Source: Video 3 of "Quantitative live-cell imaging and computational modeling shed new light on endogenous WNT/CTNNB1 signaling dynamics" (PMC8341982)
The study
The authors use CRISPR/Cas9 to fuse the green fluorescent protein SGFP2 to endogenous CTNNB1 (beta-catenin) in HAP1 cells, a near-haploid human line, so that the whole CTNNB1 pool is labelled. They follow its level, location and mobility in living cells, with and without WNT pathway activation, and build a computational model.

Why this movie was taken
It is the time-lapse with 8 µM CHIR99021, a GSK3 inhibitor that acts at the level of the destruction complex rather than at the receptor; companion movies show vehicle (BSA) and WNT3A protein. HAP1 SGFP2-CTNNB1 cells (clone 2) were filmed by confocal microscopy at 37°C. Left, green: SGFP2-CTNNB1. Middle, magenta: SiR-DNA, marking nuclei. Right, grey: transmission image. One image every 5 min; the printed clock (hh:mm:ss) runs from -00:30:00 to 12:00:00, with compound added at 00:00:00. Scale bar 20 µm.

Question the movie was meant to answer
Does the amount or subcellular distribution of endogenous CTNNB1 change after CHIR99021 is added, and if so when, where, and how uniformly between cells?

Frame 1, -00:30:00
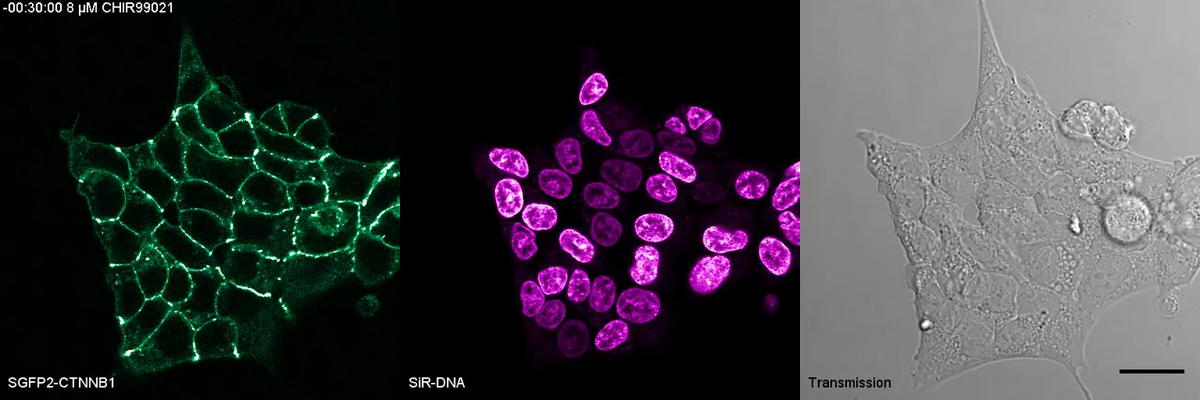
These HAP1 cells are an adherent colony in which every CTNNB1 molecule should carry SGFP2, so the signal reports the whole endogenous pool. CTNNB1 does two jobs. At adherens junctions it links cadherin tails to alpha-catenin and actin, and free in the cytoplasm and nucleus it can co-activate TCF/LEF target genes. From other work, the free pool is kept small because the destruction complex (AXIN, APC, CK1, GSK3) phosphorylates newly made CTNNB1, marking it for ubiquitination and proteasomal degradation. CHIR99021 will block the GSK3 step directly, bypassing the receptors, so synthesis should outrun degradation.

Thirty minutes before addition, the pathway looks off. CTNNB1 is concentrated along cell–cell contacts, in beaded lines with bright spots where cells meet, and is much weaker along the colony's free edges, as expected for a cadherin-bound pool. Cytoplasm is dim, and most areas marked as nuclei by SiR-DNA are darker still, consistent with ongoing turnover of free CTNNB1. One rounded cell shows more diffuse signal, perhaps because of its shape or condition. Nuclei in the close-up have interphase chromatin texture; their differing SiR-DNA brightness probably reflects dye loading or focal height as well as DNA state, so it is no measure of signaling.

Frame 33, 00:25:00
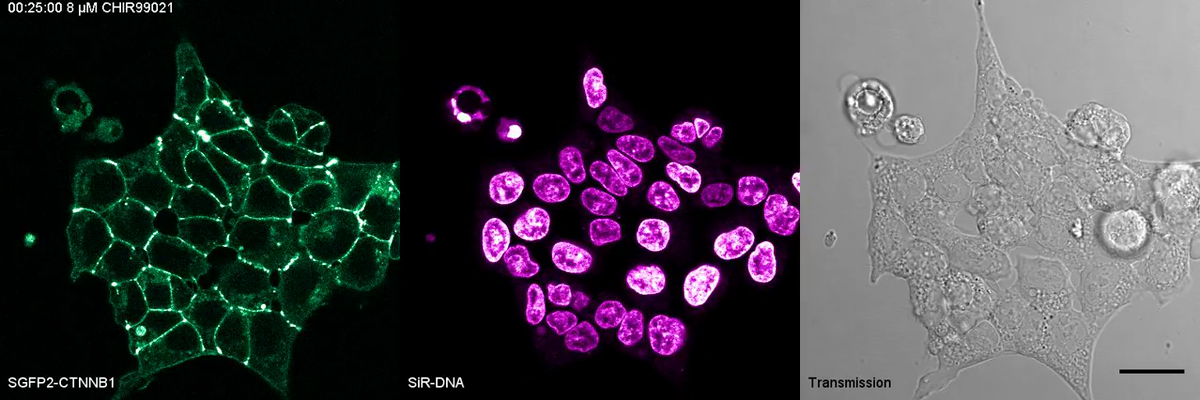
Twenty-five minutes into GSK3 inhibition, the free CTNNB1 pool appears to be starting to rise, though only slightly. Many cells now have a faint SGFP2-CTNNB1 haze in the cytoplasm. Nuclei remain darker than cytoplasm but look less empty, and small gaps or vacuole-like spaces between cells now stand out as darker than the nuclei. The change is recent, barely evident at 5 min. It fits newly made protein escaping phosphorylation and accumulating at the pace of synthesis, but a small focal shift could contribute.

Junctional CTNNB1 persists as bright lines while cells shuffle and the colony's free edge reshapes, so there is no sign that the adhesive pool is being emptied to supply the haze.

At the colony's far edge, one cell condensed its chromosomes before addition and seemed to align them by 5 min, so CHIR99021 did not trigger that mitotic entry. The detached bodies with compact or peripheral DNA are probably dying cells that drifted in.

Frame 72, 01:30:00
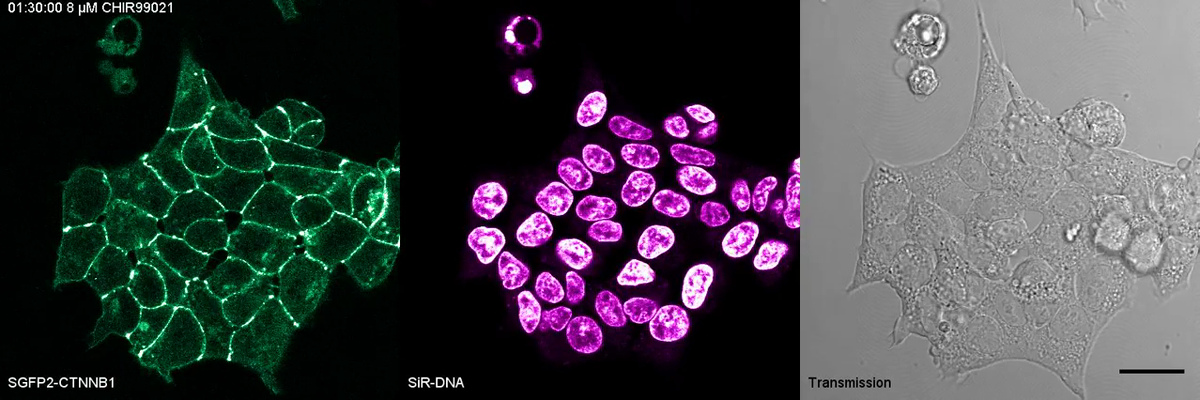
CTNNB1 is now accumulating outside the junctions across most of the colony. The SGFP2 haze has thickened gradually, without a sudden step, while the cell-free background stays dark. This persistence makes a focal shift a weaker explanation for the earlier rise. With GSK3 blocked, newly made CTNNB1 is probably escaping phosphorylation and degradation, so the pool builds at roughly the rate of synthesis.

The nuclei are filling proportionally faster than the cytoplasm. Typical nuclear SGFP2 signal has about tripled since before addition, whereas the cytoplasm beside it has risen by less than half, so the old exclusion is being lost. It is not gone: most nuclei are still somewhat darker, at about two-thirds to four-fifths of the cytoplasmic signal. That fits free CTNNB1 entering nuclei as it builds up, perhaps with better nuclear retention too. The rise is widespread but somewhat uneven between cells.

Junctional CTNNB1 still outlines the contacts as neighbours shift, so adhesion continues alongside the growing free pool. A rounded cell above the colony becomes two bodies between 01:05 and 01:15, probably completing division; its DNA lies outside the focal plane.

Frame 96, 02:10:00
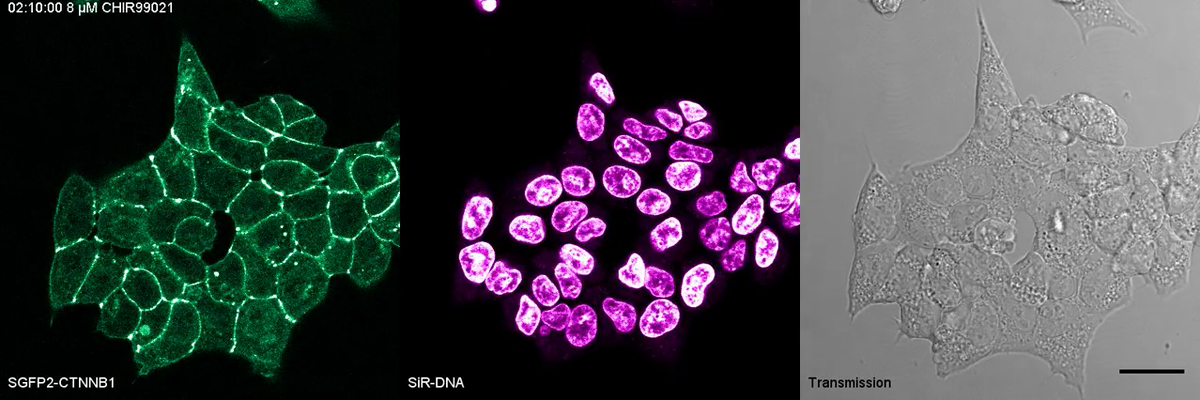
CTNNB1 outside the junctions keeps building steadily: nuclear SGFP2 signal has gained about another third in 40 minutes, and the cytoplasm has risen more slowly. This still fits synthesis with degradation impaired. Most nuclei have now closed to just below or level with the cytoplasm, so CTNNB1 has stopped being excluded without yet being concentrated there, and the rise remains uneven between cells.

The colony is also remodelling. A small space between central cells opens into a crescent, mostly between 01:40 and 01:55, and the membranes facing it lack the strong CTNNB1 line still seen where neighbours touch. Junctional CTNNB1 therefore continues to track contact. Meanwhile cells move outward into the pointed protrusion, their nuclei following by 02:10; such traction could help pull the gap open, but cell rearrangement alone might suffice. Nothing here ties it to CHIR99021.

The pair of rounded cells that appeared to divide earlier flatten into the colony, and extra, dimmer nuclei come into focus there, strengthening the division interpretation.

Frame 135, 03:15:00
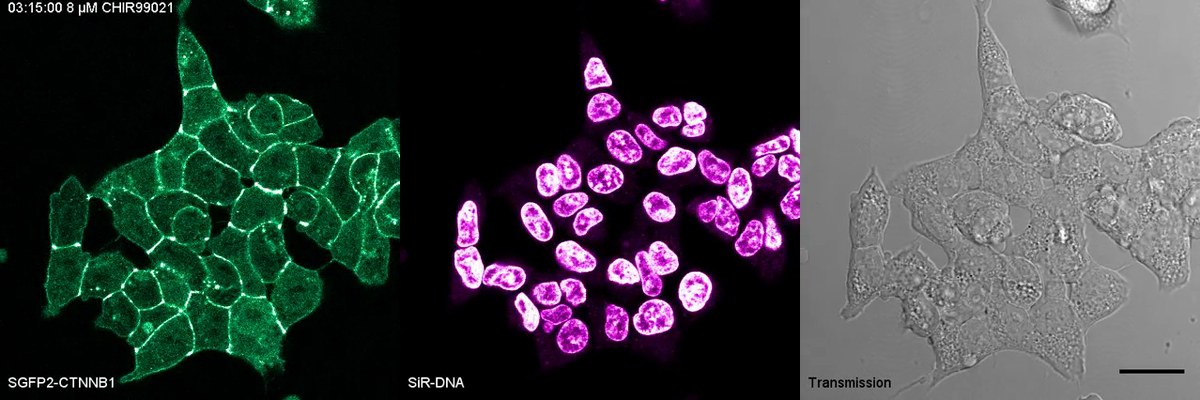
The free CTNNB1 pool is still climbing at close to its earlier pace: nuclear SGFP2 signal has gained roughly another third since 02:10, with no sign of levelling off. Synthesis therefore still outruns whatever degradation remains. The SGFP2 haze now spans cytoplasm and nucleus in most cells, and typical nuclei have drawn nearly level with their cytoplasm; few, if any, clearly exceed it. Exclusion has been lost rather than replaced by strong nuclear concentration. Cells are rising fairly evenly together, although some broad, flat cells at the lower edge look brighter than their neighbours; cell thickness could contribute as well as real differences in CTNNB1 turnover.

The colony is also giving way mechanically. Gaps along the left flank merge and widen by about 02:30. On the other side a slit opens from about 02:25 and by 02:40–02:45 is a long cleft separating the right-hand cells from the centre, while the central crescent shrinks. CTNNB1 lines are lost where membranes part but stay bright where cells still touch, including between the two left-hand cells. Probably cell traction is breaking contacts locally rather than CHIR99021 dissolving junctions wholesale. Beside the cleft, nuclei shift and deform but keep interphase texture.

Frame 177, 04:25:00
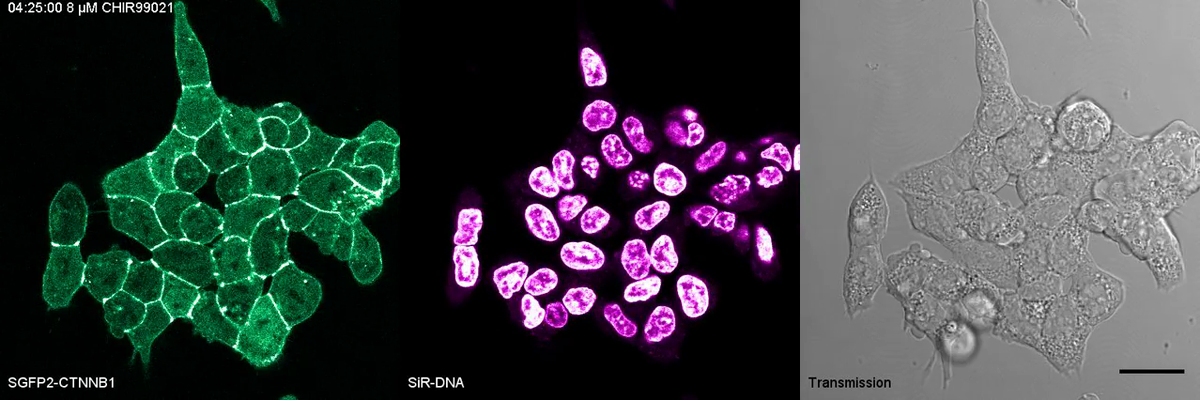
Free CTNNB1 is still rising: nuclear and cytoplasmic SGFP2 signals have each gained a further fifth or so since 03:15. The haze remains somewhat uneven between cells, and nuclei now match their cytoplasm. Synthesis still exceeds residual degradation, so no new balance has been reached.

The clearest event is a central cell completing mitosis with GSK3 inhibited. Its chromosomes condense by 03:25, appear free by about 03:30–03:35 and hold a plate from 03:40 to 03:55. At 04:00 they form a ring of two arcs, probably the start of anaphase seen obliquely, and by 04:05 two sets lie about 9 µm apart. Two rounded cells outlined by CTNNB1 have formed by 04:10, and two small, compact daughter nuclei are present by 04:25. About half an hour from free chromosomes to anaphase leaves little room for a delay. GSK3 inhibition impairs chromosome alignment in other human cells (PMC1976608), but here it does not prevent segregation, though subtle errors would be missed. A cell at the lower edge also rounds up, shows a ragged chromosome plate at 04:15 and is two bodies by 04:20, so it divides as well.

CTNNB1 still outlines contacts around the daughters. The left-hand pair, now largely parted from the colony, keeps its shared junction, and the right-hand cells crowd together along bright contacts, again indicating local remodelling rather than general junction loss.

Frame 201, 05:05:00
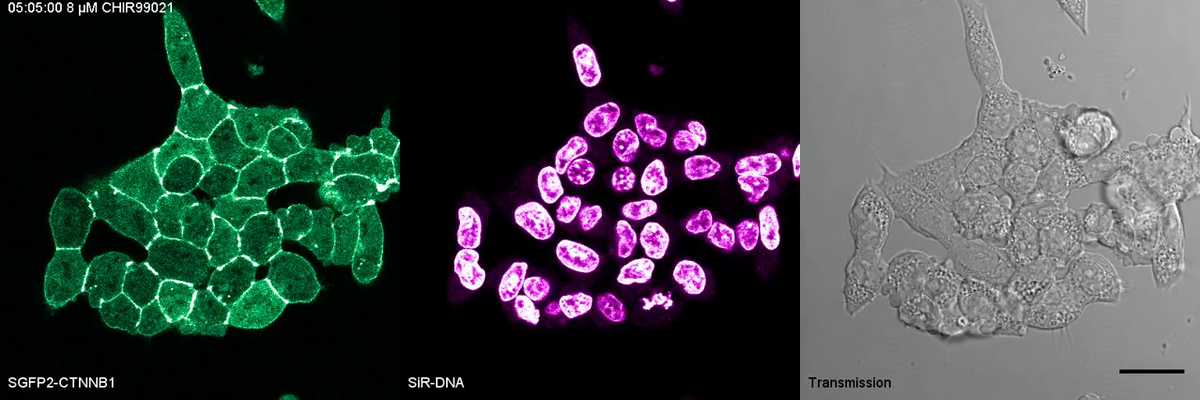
Free CTNNB1 is still climbing, with nuclear SGFP2 signal up by about another tenth or more in 40 minutes. The haze fills cytoplasm and nuclei equally, so the pool is growing in both compartments at once and synthesis has not yet been matched by residual degradation.

Cell division continues under GSK3 inhibition. The central daughters' nuclei enlarge and round up as their chromatin decondenses, early G1 behaviour. One daughter looks dimmer for CTNNB1 than its neighbours, possibly because of its rounded shape. In the right-hand group a nucleus with condensing chromatin gives way to chromosomes around its rim by 04:30 and a free cluster by 04:35. The cell then rounds upward and its DNA leaves the focal plane, so the outcome is unseen. The bright, flat cell at the lower edge condenses by 04:55–05:00 and has a rough, plate-like chromosome cluster by 05:05, so high CTNNB1 does not block mitotic entry.

Junctional CTNNB1 stays bright around these cells. A left-flank cell spreads toward the separated pair and appears to regain contact, while a cleft opens on the right: contacts are being exchanged rather than lost.

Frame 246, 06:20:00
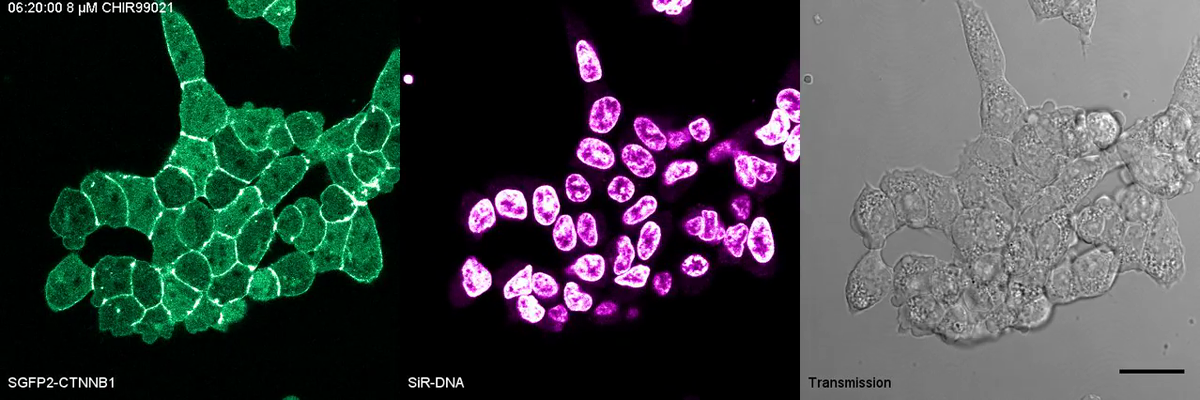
Free CTNNB1 has crept up again, by about a tenth since 05:05, but the climb is now easing. Nuclei stay level with the cytoplasm. With synthesis presumably continuing, this slowing is what would be expected as residual degradation begins to catch up with the larger pool. A pair of central cells, probably the earlier daughters, still looks dimmer, so cells differ.

The bright lower-edge cell completes mitosis. Its chromosomes are scattered at 05:15 and still a ragged plate at 05:40. By 05:45 the sphere has shrunk, with a second body behind it, and a daughter nucleus with lumpy, decondensing chromatin comes into focus at 05:55. CTNNB1 stays high and diffuse throughout. From free chromosomes to two bodies takes about 40–45 minutes, some ten minutes longer than in the central cell. With frames five minutes apart and the spindle viewed at an angle, that difference is too small to show an alignment delay.

On the left, cells pull together, and the upper cell of the separated pair rejoins through bright CTNNB1 contacts, while its link to its partner narrows. On the right, a lower-edge cell bridges to the neighbouring group. Junctions can therefore still form under CHIR99021, presumably drawing on the enlarged pool.

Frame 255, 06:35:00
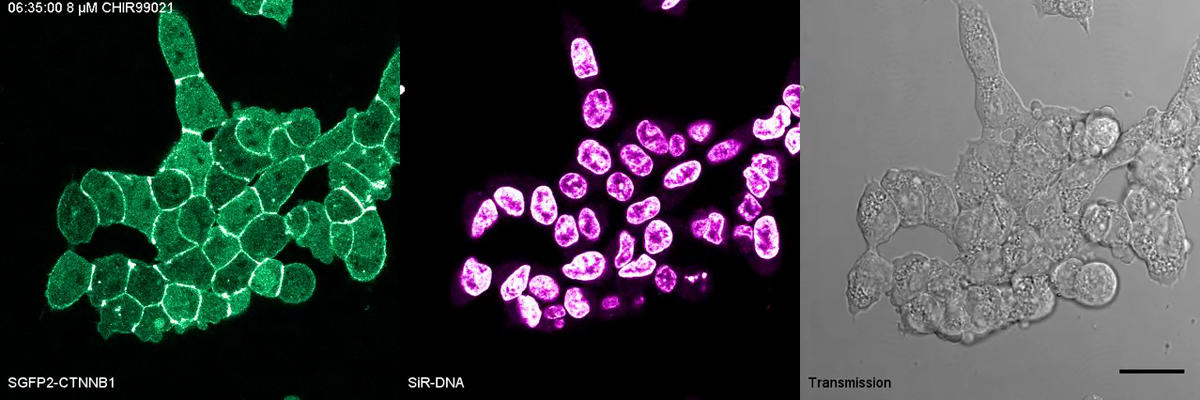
Free CTNNB1 barely changes over these 15 minutes: the SGFP2 haze shows no clear net gain, so the earlier steady climb has largely eased, and nuclei are level with the cytoplasm rather than clearly above it.

The main event is another mitotic entry with GSK3 inhibited. In the lower-edge cell beside the right-hand gap, chromatin is condensed around the nuclear rim at 06:20, in late prophase. By 06:25 the chromosomes are a free, irregular cluster, so the nuclear envelope has probably broken down, and by 06:30 they are more compact. At 06:35 only small fragments remain in focus; the cell has rounded into a sphere, probably lifting most chromosomes out of plane, so missegregation cannot be inferred. Its CTNNB1 stays diffuse.

As this cell rounds, it retracts from the right-hand group, opening the gap to the outside, but keeps a CTNNB1-lined contact with its other neighbour. Cortical tension probably broke the weaker attachment. On the left, the lower cell of the separated pair gains a bright contact with the main colony, so junctions still form locally.

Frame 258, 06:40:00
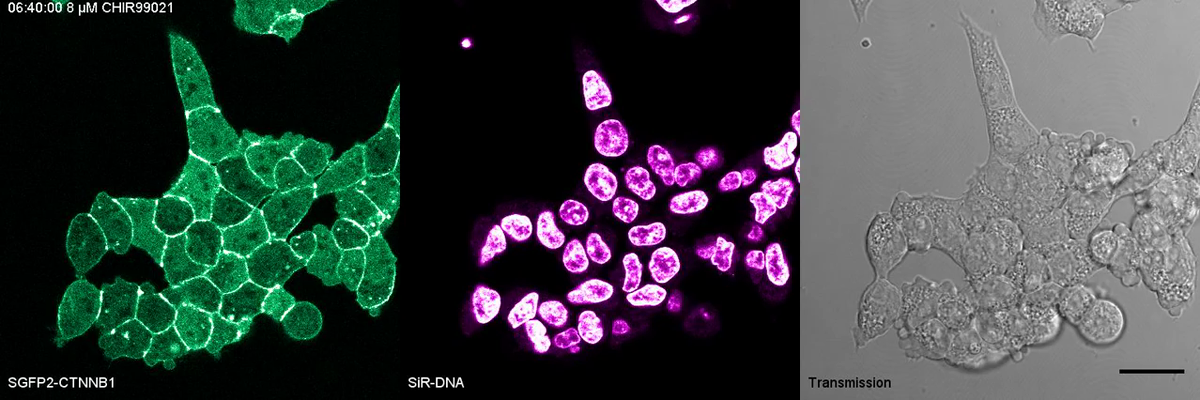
Free CTNNB1 is unchanged. SGFP2 haze still fills cytoplasm and nuclei without visible nuclear excess, and bright contacts persist; five minutes is too short to reveal any remaining slow drift in the pool. The colony and the separate cells above it shift together, which is a field displacement rather than collective migration.

Several interphase nuclei change outline without condensing. In the central colony one becomes more bean-shaped, while another narrows at its middle. Crowding and cytoskeletal forces probably bend them, although a slightly different optical section could also expose existing folds; a neighbouring nucleus at the lower edge becomes dimmer and blurred.

The lower-edge mitotic cell stays spherical, with diffuse CTNNB1 and a bright contact with its neighbour. Only faint DNA signal is in focus, so its chromosome alignment remains unresolved. The left-hand pair also keeps its narrow CTNNB1-lined link, showing that this adhesion survives the surrounding remodelling.

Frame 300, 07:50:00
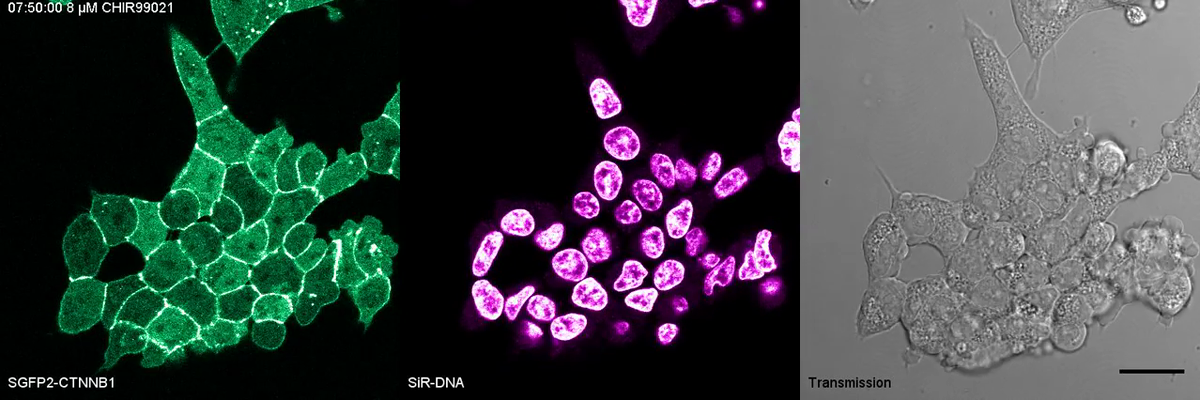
The typical cell now holds its free CTNNB1 level, but the cells are beginning to diverge. Some stay as bright as before or brighten while others dim, so the SGFP2 haze is more uneven than at 06:20. Nuclei match the cytoplasm or run very slightly above it, without strong enrichment.

The lower-edge mitotic cell divides. Its chromosomes form a compact cluster at 06:50–06:55, the sphere elongates at 07:00 and by 07:05 it is two smaller bodies. One contains a compact chromosome mass at 07:10, and a small textured nucleus appears in the other by 07:35–07:50. That is about 35–40 minutes after envelope breakdown. Anaphase itself falls outside the plane, so segregation accuracy is unknown.

Meanwhile the colony exchanges contacts. On the left, the pair's narrow link broadens into a wider CTNNB1-lined junction by 07:00, and the enclosed space shrinks. The right-hand cells pull away from the strand above by about 07:25–07:35, having closed onto the central colony. Their shared contact is intensely CTNNB1-rich and their nuclei are folded without mitotic condensation, probably from contractile crowding. A separate upper cell also moves closer and reaches the protrusion through a thin process, perhaps an exploratory contact.

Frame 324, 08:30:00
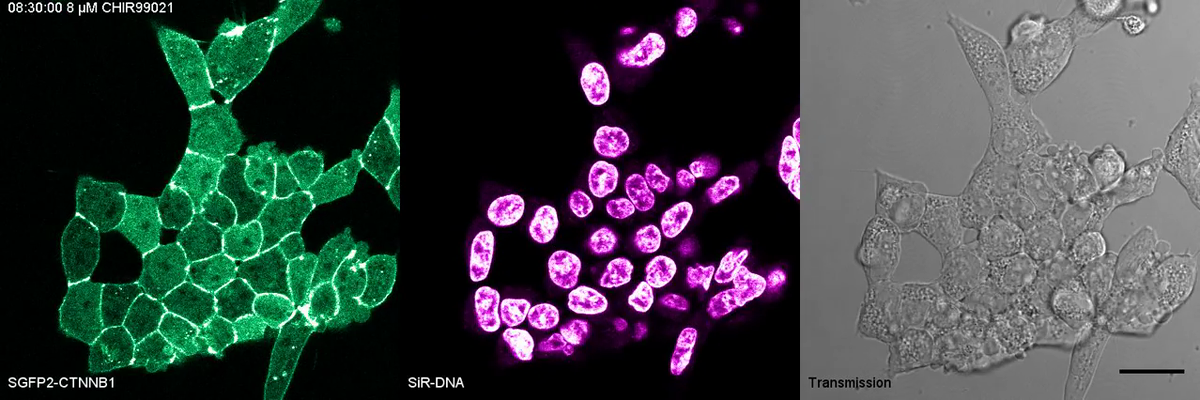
Typical free CTNNB1 is steady. SGFP2 haze fills cytoplasm and nuclei, still clearly brighter in some cells than others and without strong nuclear enrichment, so the main activity is again adhesive and mechanical.

The upper cell's thin process indeed preceded adhesion. The cell closes on the protrusion, and by 08:10 a CTNNB1 line runs along its border with the elongated tip cell, strengthening by 08:15. By 08:30 a small hole opens at the foot of this new contact, where the upper cell, the tip cell and the cell below it meet, while CTNNB1 stays bright along the rest. Cadherin engagement is probably recruiting CTNNB1 to membranes as they meet.

Beside the CTNNB1-rich contact on the right, a cell squeezes out of the crowded edge. Its nucleus bends and tapers to a point at 07:55–08:00, then straightens into a rod by 08:10 as the cell body elongates outward. This suggests cytoskeletal forces moving the nucleus through a constriction; its interphase texture argues against mitosis. The right-hand cells then fan out, shortening the intense contact, while the enclosed space on the left enlarges.

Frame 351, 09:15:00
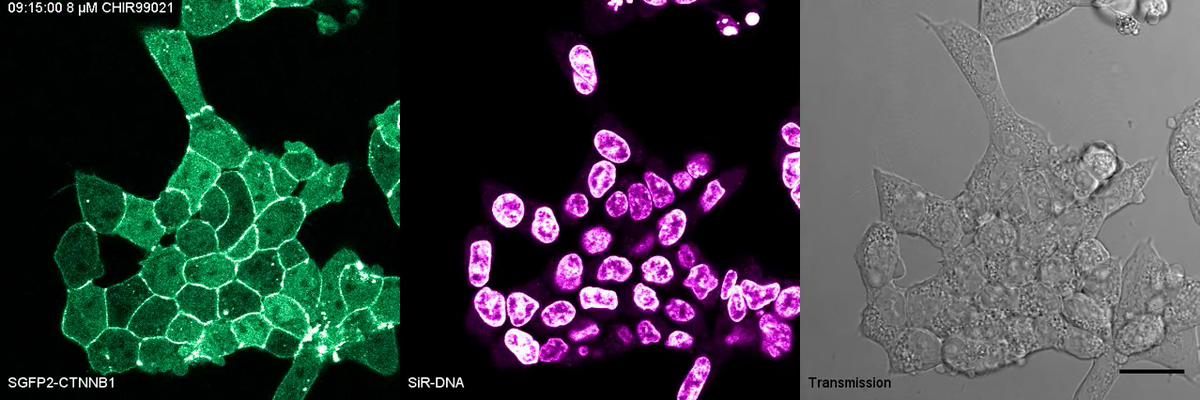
Typical free CTNNB1 is steady, but the cells are growing apart: the brightest nuclei brighten and the dimmest fade slightly. Nuclear and cytoplasmic levels rise and fall together from cell to cell, so whole cells differ in their free pool.

The upper cell's new adhesion lasts until that cell enters mitosis. At 08:35–08:40 a thin tether is all that joins it to the cell below, but its CTNNB1 line with the elongated tip cell stays continuous. By 08:50 the cell has spread back and the line is longer, though beaded. Its chromatin then condenses at 09:00 and its chromosomes are free by 09:05. As it rounds, the contact shortens to a small touching point by 09:10–09:15. Mitotic rounding is therefore the likeliest reason for its withdrawal, rather than simple failure under load. Meanwhile the tip cell stretches, and its junction with the strand below stays short and intensely CTNNB1-rich.

The right-hand cells spread outward, separating crowded nuclei, while bright CTNNB1 clusters persist where they converge. One folded profile there opens into two lobes by 09:00 without chromosome condensation, so it is either a strongly constricted nucleus or two overlapping ones sliding apart. A central nucleus fades from focus from 09:00, its fate unresolved. On the left, the outer cell's contact with its upper neighbour narrows sharply.

